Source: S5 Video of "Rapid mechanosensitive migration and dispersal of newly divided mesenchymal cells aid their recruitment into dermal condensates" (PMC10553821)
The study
The authors film cultured embryonic mouse and chicken skin, track individual mesenchymal cells of the dermis through the cell cycle, and test how tissue tension and WNT secretion affect their division and movement.

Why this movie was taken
To see the shape of single cells around mitosis, which nuclear labels cannot show. It is a skin explant from an E13.5 R26R-mTmG mouse embryo, not stretched or drug-treated as far as stated. TAT-Cre injected into the dermis switches on membrane-localised GFP (green) in scattered cells; other cells are not visible here. The explant was cultured for 24 h, then imaged by confocal microscopy every 10 min. One panel; the printed clock (h:min:s) runs from 00:00:00 to 06:40:00. Scale bar 100 µm. Drawn on by the authors: magenta and cyan dots mark cells followed through mitosis (one colour per dividing cell and its daughters), circles mark the point of division, and a white arrowhead marks a cell process. The last few frames may be repeats.

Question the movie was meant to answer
What happens to the shape and projections of mesenchymal cells before, during and after division, and where do the daughter cells go?

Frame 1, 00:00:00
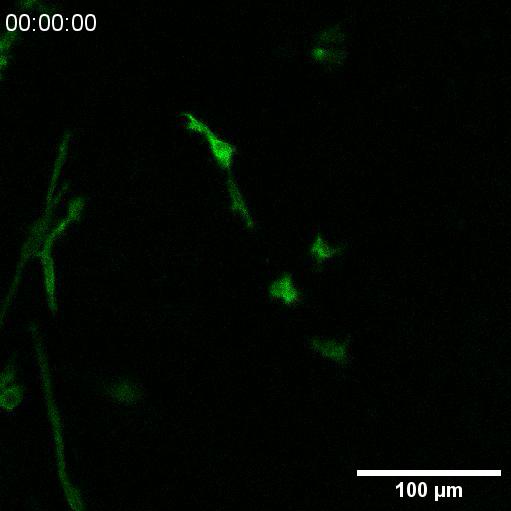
The dermal mesenchyme of embryonic skin is a loose, three-dimensional network of fibroblast-like cells in extracellular matrix beneath the epidermis. These cells reach through it with actin- and microtubule-supported processes that grip matrix and neighbours, sense tension and pull the cell along. Between E13.5 and E14.5 in mouse back skin, some also migrate together into the dermal condensates of the first hair follicles (PMC6107334). Division poses a problem for such a branched cell: in many cell types, mitotic entry loosens adhesions and stiffens the cortex into a sphere that gives the spindle room, and the daughters must then rebuild their contacts. The movie asks what becomes of the processes, and whether the daughters stay close or move apart.

TAT-Cre has recombined only a few cells, so membrane GFP outlines individuals in a tissue that is actually crowded with unlabelled neighbours. At the start, the central cell has an interphase-like shape: a body roughly 15 µm wide carries a process branched at its tip, spanning about 50 µm in all. A spindle-shaped streak lies end to end with it, at about half its membrane brightness, so it is probably a neighbour rather than a second arm. Other cells are longer and thinner, while several nearby are compact with short points. Those could be less extended, or have arms running out of the optical plane. No cell is yet marked as dividing, and membrane label alone cannot reveal cell-cycle phase.

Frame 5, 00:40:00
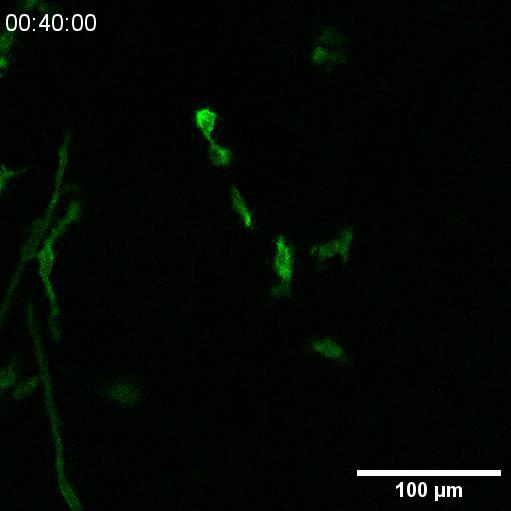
Mesenchymal cells are moving through the matrix in two steps: a process goes out, then the cell contents flow into it. The compact cell below the central one shows this best. It extends a process by 10 min, then its bulk shifts about 20 µm along it, leaving a dimmer trailing lobe. Its neighbour likewise reaches out sideways and shifts that way. Probably actin protrusion and adhesion lead, with myosin contraction pulling the body and nucleus forward.

The central cell fills its upper process in the same way, but then its pointed tip retracts. By 30–40 min a rounded upper body about 16 µm wide is joined by a thin neck to a smaller lobe where the old body lay. This dumbbell resembles cytokinesis, but no rounded mother came first and no division is marked. Translocation, perhaps with early pre-mitotic rounding, fits better. A clear gap opens by 30 min between that lobe and the dimmer spindle-shaped streak below it, which shows that the streak is a separate cell.

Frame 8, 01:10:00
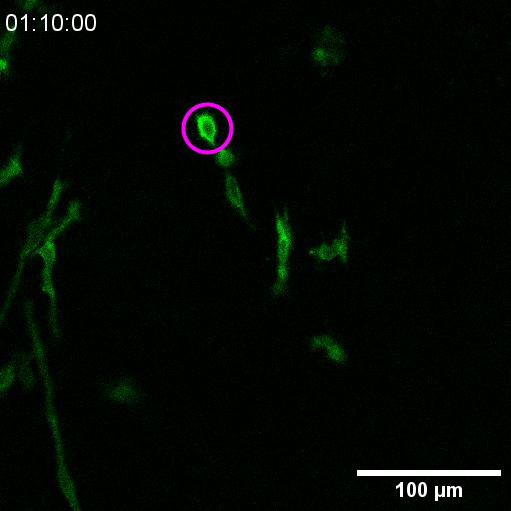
The central cell is now marked as dividing, and it reaches this point by drawing in its process and compacting. From 40 to 60 min the neck below its body shortens but stays joined to the smaller lobe. By 70 min the body is a smooth oval about 14 by 23 µm with a strong membrane rim and a short tail pointing at the lobe; the drawn circle crosses the join, so whether the link persists is hidden. Probably adhesions disassemble while RhoA-driven actomyosin stiffens the cortex, although rounding is incomplete. In 3D collagen, most fibrosarcoma cells likewise stay elongated through mitosis (PMC4872764). I see no furrow or two daughters yet.

The circle centres on this upper body, not the neck, so the dumbbell was probably not cytokinesis. The lobe, about 13 µm wide, is then probably a part of the mother that she keeps behind as a process. It looks round and rimmed at 50 min, so a touching neighbour is not excluded.

Nearby cells keep moving: the spindle-shaped cell advances about 10 µm toward that lobe, trailing a thin tail, and the compact cell extends a forked front about 20 µm the same way. An elongated cell farther off draws back about 30 µm of its arm, leaving a dim spot at the old tip, as if that end stayed attached.

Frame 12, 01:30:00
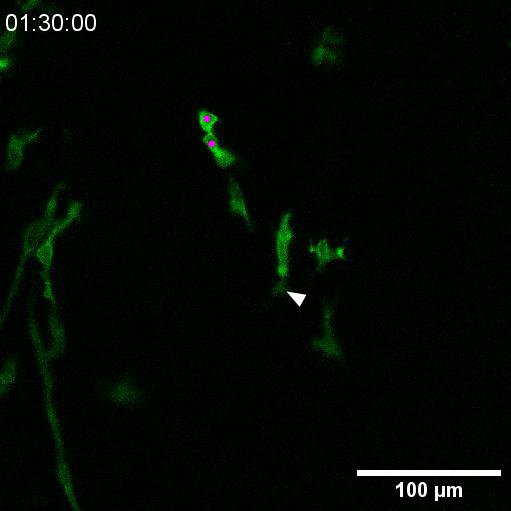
The marked cell completes most of cytokinesis within about 20 min. It constricts across its long axis, so by 80 min two lobes lie about 11 µm apart, centre to centre. By 90 min the daughters sit about 18 µm apart, joined by only a thin neck, and membrane label cannot show whether abscission has occurred. Probably the spindle aligned with the oval mother's long axis, as in elongated cells in 3D collagen (PMC4872764), and a RhoA-driven actomyosin ring cut across it, so the daughters part along the line of the withdrawn process.

The daughters re-spread almost at once: the upper one gains a pointed corner, while the lower one is openly continuous with the lobe below, which brightens and widens. This fits the lobe being the mother's retained process, now refilled by a daughter, though two abutting cells remain possible.

The once-compact cell, now elongated, draws its forked end into one taper yet keeps the dim, thin-necked process the authors mark. Farther off, an undivided cell extends a process about 25 µm long, so protrusion continues around the division.

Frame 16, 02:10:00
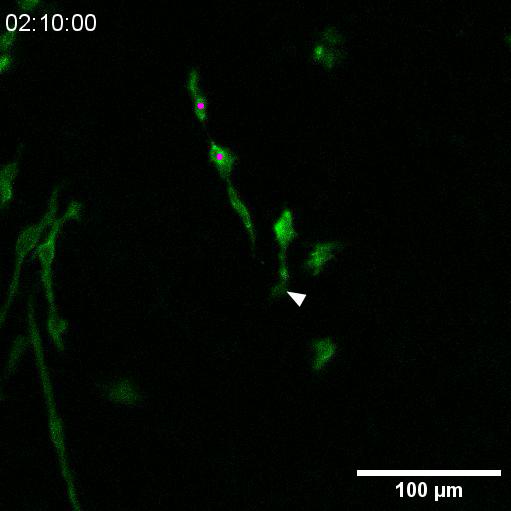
The sister cells are moving apart along the division axis while re-spreading into migratory shapes. Their centres go from about 18 to 38 µm apart in 40 min, fastest in the first 10, and each shifts roughly 10 µm in opposite directions. The lower daughter flows into the lobe below it, forming one body by 01:50. The lobe was therefore probably a process the mother kept through mitosis, giving this daughter a ready track; in flat culture, retraction fibres are known to guide daughters back over the mother's footprint (PMC7614879). The upper daughter sends a new process away from its sister, reaching about 37 µm overall. The bridge thins to a barely visible thread, probably a stretched midbody tether, though abscission cannot be judged. By 02:10 the lower daughter's tail meets the spindle-shaped cell, which may be a real contact or overlap.

The arrowed cell gathers its contents into a bright, compact body about 15 µm wide, but keeps a thin, beaded process about 30 µm long. This could be early mitotic rounding with a retained anchor, or ordinary translocation; it is not yet marked as dividing.

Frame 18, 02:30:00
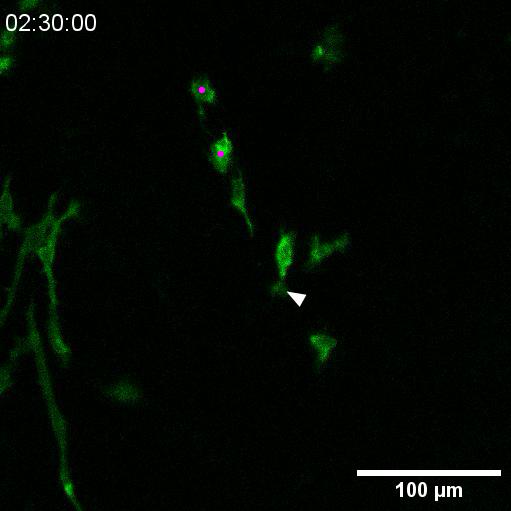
The upper daughter does nearly all of the separating now, by moving its body into the process it had sent away from its sister. Its centre advances about 15 µm by 02:20, while a short side branch appears. By 02:30 the body is compact, about 16 µm wide, with the branch drawn back or merged and a thin tail toward its sister. The sisters end about 46 µm apart, after a slight settling back. This is the two-step movement seen in undivided cells, so the daughter has resumed ordinary migration within about an hour of division. The lower daughter hardly moves: it rounds up, then extends a short spike on the side facing its sister. A gap opens between it and the spindle-shaped cell, whose rear shortens, so any contact was brief.

The arrowed cell's body moves about 18 µm into its retained process, whose far end stays put. The process probably acts as an anchor that myosin pulls against. The movement is ordinary translocation, but the cell ends as a shorter, smooth, rimmed oval, so it may also be preparing for mitosis, as the first mother's shift did.

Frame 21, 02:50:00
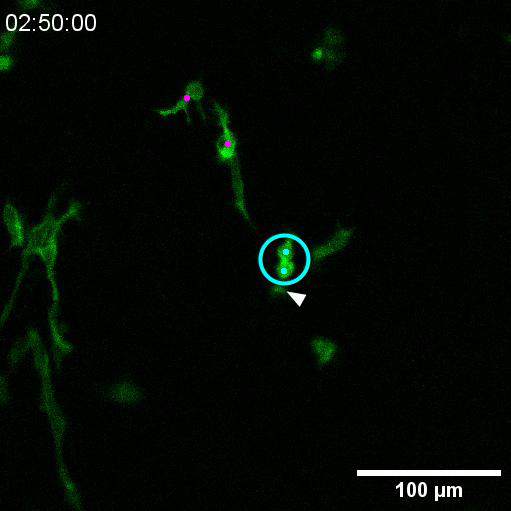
The arrowed cell is dividing. Between 02:30 and 02:40 it shortens into a plump oval about 14 by 25 µm, ending close above its process. By 02:50 it has pinched across its long axis into two lobes about 13 µm apart. Its body had moved into its process and compacted just before mitosis, as the first mother's did. Cytokinesis again splits the cell along the process axis, probably because the spindle follows the mother's elongation. The process tip remains in place and no dimmer than before rounding. The drawn circle crosses the narrow space between it and the cell, so a surviving link can be neither seen nor excluded, but the tip itself has clearly not been withdrawn.

The first daughters rebuild processes without separating further (about 43 µm). The upper one rounds its body and sends an arm of roughly 23 µm sideways, off the division axis. The lower one grows its spike into a similar process on its sister's side and shifts about 8 µm that way, so divergence is not fixed. The spindle-shaped cell closes the gap behind it, restoring apparent contact or overlap.

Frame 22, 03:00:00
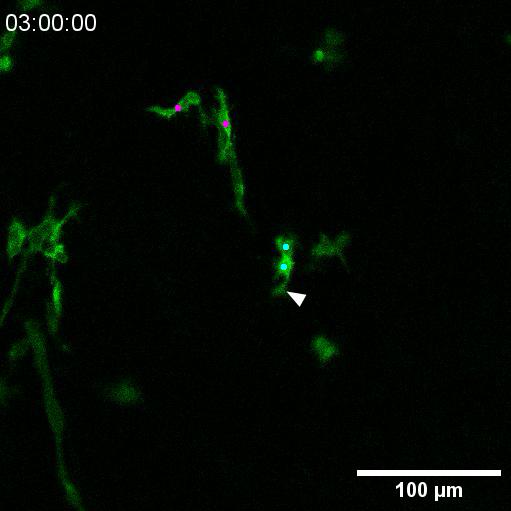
The second pair of daughters begins re-spreading within 10 minutes of cytokinesis, before the two have separated much (centres still about 14 µm apart). The upper one grows short corners. The lower one is visibly continuous with the process at the arrowhead, whose tip has stayed in place. The process therefore probably survived mitosis as an anchor and is now being refilled; fresh outgrowth to a tip left behind is also possible. This repeats what the lower daughter of the first division did. Other elongated, mesenchymal-like cells also keep processes through mitosis when rounding is incomplete (PMC7619237).

The first daughters are now migrating by translocation. The lower one moves about 14 µm into the process it had built on its sister's side, its rounded body stretching out, while the upper one empties its body into its sideways arm. They are now about 35 µm apart, down from about 42. A dim strand lies between them, which could be a side branch, the sister's trailing process or another cell coming into the optical plane. Separation is therefore partly reversible, each daughter following its own newest process.

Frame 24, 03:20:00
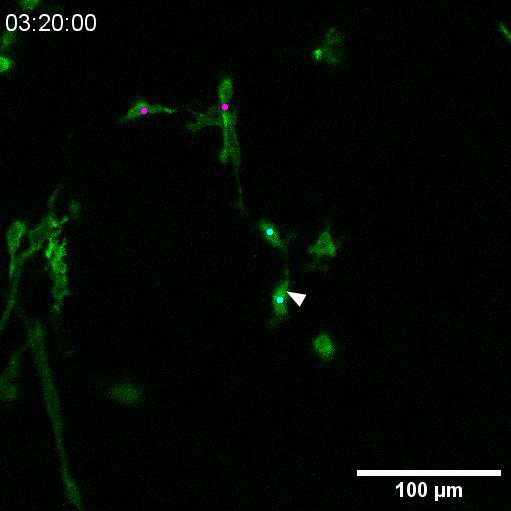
The second pair of daughters is dispersing quickly along the division axis, going from about 14 to 35 to 48 µm apart in two 10-min steps. The lower one does most of this. It moves about 24 µm into and past the process at the arrowhead, which strengthens the view that the mother's process gave it a path and a grip. The upper one shifts about 13 µm the other way by 03:10, to near the spindle-shaped cell's tail, then nearly stops. A fine strand still runs between the sisters, either trailing processes or a stretched midbody bridge.

The first daughters separate again, from about 35 to 56 µm, so their approach was temporary. The upper one moves its body about 24 µm along its sideways arm, trailing a thin tail.

The spindle-shaped cell's rear thins to a thread ending in a small foot. Beside the lower daughter, a dim rounded blob appears at 03:10 and fans out toward the other sister by 03:20. It is as dim as the spindle-shaped cell, so it could be that cell's front passing under the daughter, or another cell moving into the optical plane.

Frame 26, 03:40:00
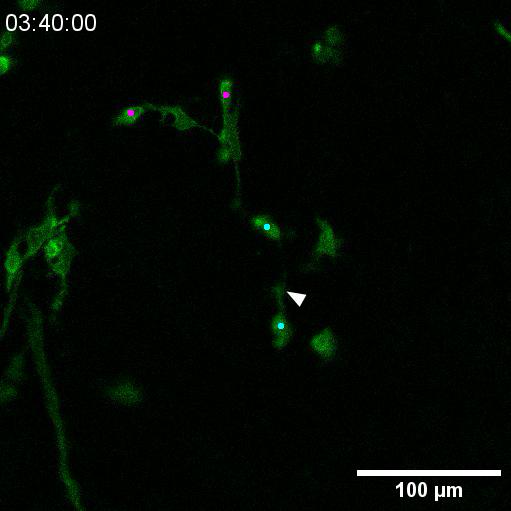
The second pair of daughters keeps dispersing, and the lower one does most of it by migrating rather than by being pushed apart. The sisters go from about 48 to 56 to 70 µm. The lower daughter travels about 18 µm, faster in the second 10 min, and leaves a thin process trailing at the arrowhead. The mother's path has thus become this daughter's rear, probably drawn forward by myosin contraction. The strand between the sisters is no longer continuous, consistent with a retracted or broken tether, or one out of plane.

The first daughters reach about 67 µm, mostly by 03:30, one continuing sideways and the other shifting about 8 µm along its long process. The dim fan beside the latter widens into a sheet, then moves sideways as a perforated body with thin strands toward both that daughter and her sister. The spindle-shaped cell keeps its own body and tail beside the daughter, so the perforated body is probably a separate cell, though overlap leaves its origin and its contacts unproven.

In the distant cluster, a process has turned bright and beaded since 03:00, and beside it lies a compact, rimmed body about 13 µm wide. It may be rounding, or only gathering its contents.

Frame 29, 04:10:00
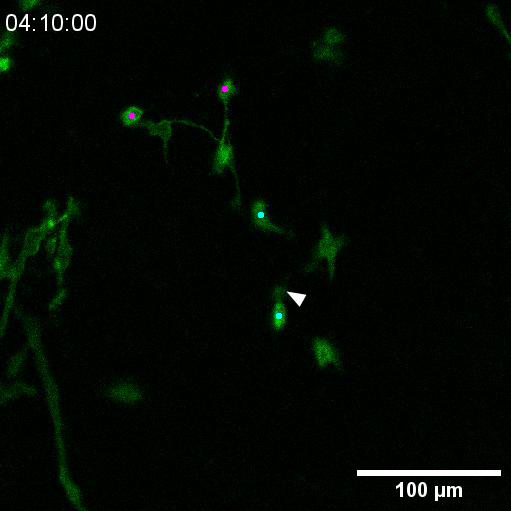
Both pairs of daughters stop separating, and each cell now remodels its own processes. The second sisters peak at about 76 µm at 03:50, then settle near 71 µm. The lower one extends a leading spike, withdraws it by 04:00, and slides about 9 µm back toward the process at the arrowhead, still in place. Probably its new front failed to grip, so contraction pulled the body toward the better-anchored rear. The upper one creeps about 9 µm away, leaving a tapered tail.

The first sisters hold at about 67 µm while their bodies compact to roughly 14 µm. A second mitosis so soon is unlikely; a pause between steps fits better. The process between one sister and the spindle-shaped cell thins to a thread as that cell's body gathers, while its own foot stays where it was.

The perforated body shifts about 15 µm toward the other sister and grows a side process, behaving as a separate cell that keeps one thin thread to the spindle-shaped cell. In the distant cluster, the rimmed body loses its compact shape without visible division, so it was probably not in mitosis.

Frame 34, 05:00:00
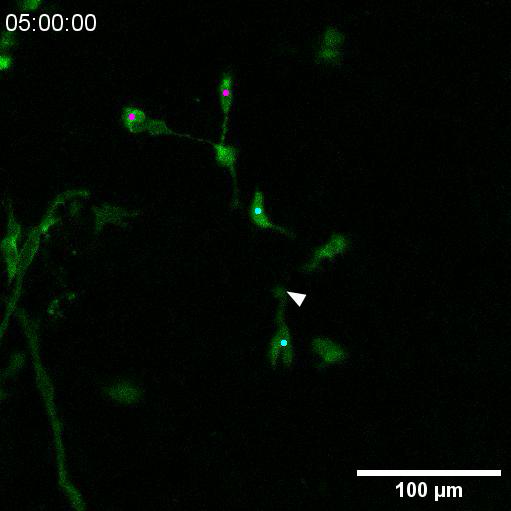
The second pair of daughters resumes separating after its pause, going from about 71 to 93 µm, again mostly through the lower daughter. It stalls until 04:30, then moves about 19 µm by 04:50 and stops, with a two-pronged front by 05:00. Its rear process stretches while its tip stays at the arrowhead. The slide back I described was therefore a temporary loss of grip; a new front now probably holds well enough to pull the body forward. Its sister hardly travels: it withdraws its tail, compacts, then regrows a tail and adds an opposite arm away from its sister.

The first sisters stay about 67 µm apart. One lengthens along its process; the other remains compact beside the dim perforated cell, which loses its side process and streamlines into a spindle with a thread toward the spindle-shaped cell. That cell extends a second process and retracts it, probably sampling the matrix.

In the distant cluster, a ragged cell emerges and moves away as beaded membrane remains nearby, perhaps its broken trailing process.

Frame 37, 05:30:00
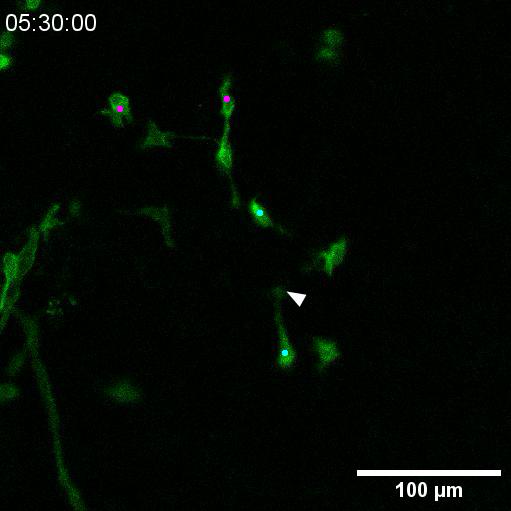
The two sister pairs keep diverging, now slowly and through one active sister each. The second pair goes from about 93 to 99 µm. Its lower daughter withdraws its two-pronged front by 05:10 and gathers into a drop-shaped body about 7 µm farther on, while its rear process, about 35 µm long, still ends at the arrowhead. Probably only one prong gripped and myosin pulled the contents into it, with rear adhesion limiting the advance. Its sister repeatedly withdraws and regrows its front without net travel, so protrusion alone does not move a cell.

The first pair goes from about 67 to 75 µm, as one daughter stretches, leaves the dim cell and becomes compact with short spikes, so that meeting was brief. The dim cell turns star-shaped, yet its thread to the spindle-shaped cell persists, fainter near its far end by 05:30. Unlike the passing contact, this link has outlasted repeated changes of shape, although true adhesion is unproven.

The undivided ragged cell outpaces them, moving about 37 µm, fastest between 05:10 and 05:20, before bending with a new arm sideways, perhaps to turn. Recent division is thus not needed for rapid migration.

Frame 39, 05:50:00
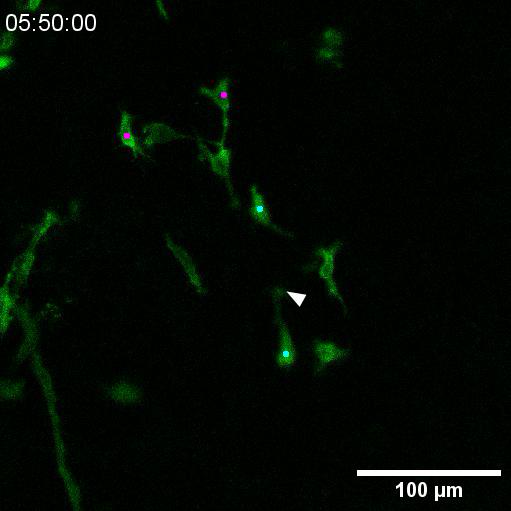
A mesenchymal cell can turn by making a new arm its front, as the undivided ragged cell now shows. It moves its contents into the sideways arm by 05:40 and draws in the old front. By 05:50 it is a straight spindle about 49 µm long, its centre some 35–40 µm from its earlier position. Probably the new arm gripped better and actomyosin emptied the losing one into it, which supports the turn I suggested.

The first sisters stay about 73 µm apart, although one travels about 19 µm, because it moves roughly across the line joining them. It stretches from its spiky compact shape and comes up against the dim cell again. The other grows a side branch without travelling. The dim cell's thread still meets the spindle-shaped cell, which sends out a branch beside it. The branch may be following the same matrix path; neither that nor adhesion at the thread's end can be shown with membrane label.

The second sisters hardly separate (about 102 µm). One regrows a short front, while the lower stays tethered by its rear process at the arrowhead.

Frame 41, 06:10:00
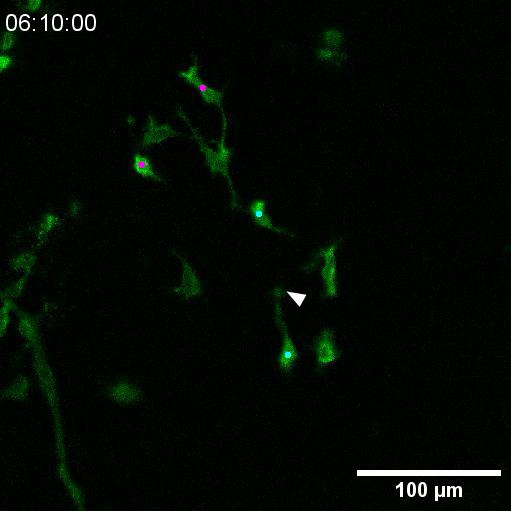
Both first sisters are now travelling, yet their separation falls from about 73 to 68 µm because each follows its own front. One moves steadily, about 11 µm per 10 min, shortening from a spindle into a compact body with a pointed front. It passes the dim cell and leaves it behind, so that meeting was again brief. A small membrane spot stays where its rear was, probably a shed fragment or an adhered tip joined out of plane. The other fills the side branch it had grown, moving about 15 µm, mostly after 06:00, while its thin rear still reaches the spindle-shaped cell. That branch was therefore the start of a turn.

The spindle-shaped cell extends a process about 35 µm long that crosses the dim cell's thread. The thread can still be followed on both sides of the crossing, so the link between these two cells persists while each reshapes.

The second sisters stay about 100 µm apart, one having withdrawn its front, the other still held at the arrowhead. The undivided ragged cell also slows, broad at its front with a tapered tail behind. Migration here is intermittent, divided or not.

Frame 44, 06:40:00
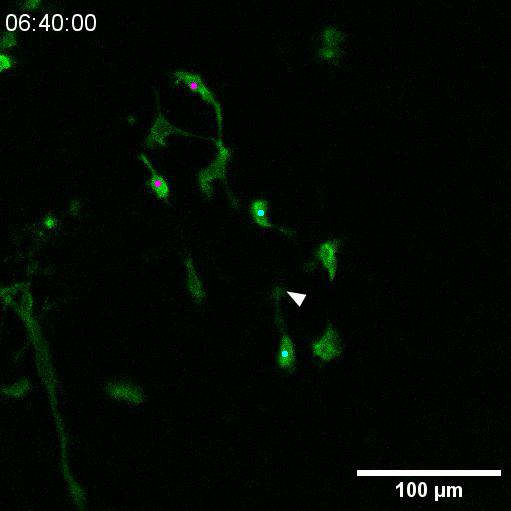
Travel depends on releasing the rear, as the first sisters now show in opposite ways. One stretches and moves about 14 µm by 06:30, then gathers into a compact body with a thin trailing process, continuing the cycle seen before. The other advances about 14 µm by 06:20, then slides most of the way back, its rear still reaching the spindle-shaped cell. Probably that rear grips better than the new front, so contraction reverses the step. They end about 72 µm apart.

The spindle-shaped cell withdraws its long process by 06:30 and fills a new lobe on another side, probably starting a turn, while the foot of its own tail has hardly moved since about 03:20. The dim cell's thread still reaches it, about three hours after the two were first seen linked, so this contact is lasting even though adhesion remains unproven.

The second sisters stay near 99 µm, the lower one's thinning rear still at the arrowhead. Both pairs thus finish well separated, mainly through intermittent migration after division along the process axis.

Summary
Dermal mesenchymal cells move in steps: a process extends and grips, the body flows into it, and the rear releases or holds. Probably actin protrusion and myosin contraction drive this cycle. Both dividing cells moved into a process first, then shortened into smooth but incompletely rounded ovals (about 01:10 and 02:40). Each pinched across its long axis (01:20–01:30 and 02:50), and the daughters re-spread within about 10 min. In each pair, one daughter refilled what was probably a process its mother had kept, while its sister built new ones.

Separation came mainly from migration, not from cytokinesis itself. The first pair went from about 18 µm (01:30) to 46 (02:30), fell back to 35 (03:00), and ended at 72. The second went from 13 µm to 48 (03:20), and reached about 100 by 05:50. Cells stalled, slid back and turned when new fronts apparently lost to better-anchored rears. Undivided neighbours moved in the same way, one as fast as any daughter.

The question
The movie answers this partly, and clearly for two cells. Before division, the mothers drew in most of their extensions and compacted (00:40–01:10; 02:30–02:40), though at least one process probably persisted. The best evidence is the process at the arrowhead: joined to the mother at 02:30, its tip in place and undimmed at 02:40–02:50, continuous with a daughter at 03:00, and still her rear at 06:40. During rounding the drawn circles cover the join in both cells, so the link itself is hidden just then, and re-growth to a tip left behind is not excluded. Afterwards, daughters quickly regained processes and moved apart along the division axis (02:10, 03:20), then along their own fronts. Two divisions in one plane cannot show how general this is, and membrane label cannot time abscission. In the authors' other movies, dividing chicken dermal cells look more fully round, and mouse periderm sisters stay in contact, so both behaviours depend on tissue or species.

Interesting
1. The process tip at the arrowhead stayed within about 4 µm for 5.5 h (01:10–06:40), spanning mitosis, although the daughter's body hid it briefly near 03:20. The mother's adhesion may pass to one daughter, giving it a path and later a tether. Retraction fibres do this in flat culture (PMC7614879). However, the undivided spindle-shaped cell kept its own rear foot just as still from about 03:20, so long-lived anchors are not special to mitosis. I am fairly sure the tip is stationary, less sure it is one continuous structure. Test with volumetric imaging, a paxillin or integrin reporter, and laser cutting of the process before cytokinesis.

2. Both mothers moved into a process shortly before dividing along that axis. Migration may therefore set spindle orientation through cell shape, as the long axis does for cells in 3D collagen (PMC4872764). This is suggestive only, from two cells. Track centrosomes, spindle and membrane in many cells, and perturb myosin or LGN.

3. A thin thread joined the dim cell to the spindle-shaped cell from about 03:40 to 06:40, while both changed shape and other contacts lasted only minutes. They could share an adhesion that transmits tension, or lie along one matrix fibre. I am fairly confident the thread persists, but not that it is adhesive. Use cadherin reporters, two-colour membranes and thread cutting, looking for recoil.

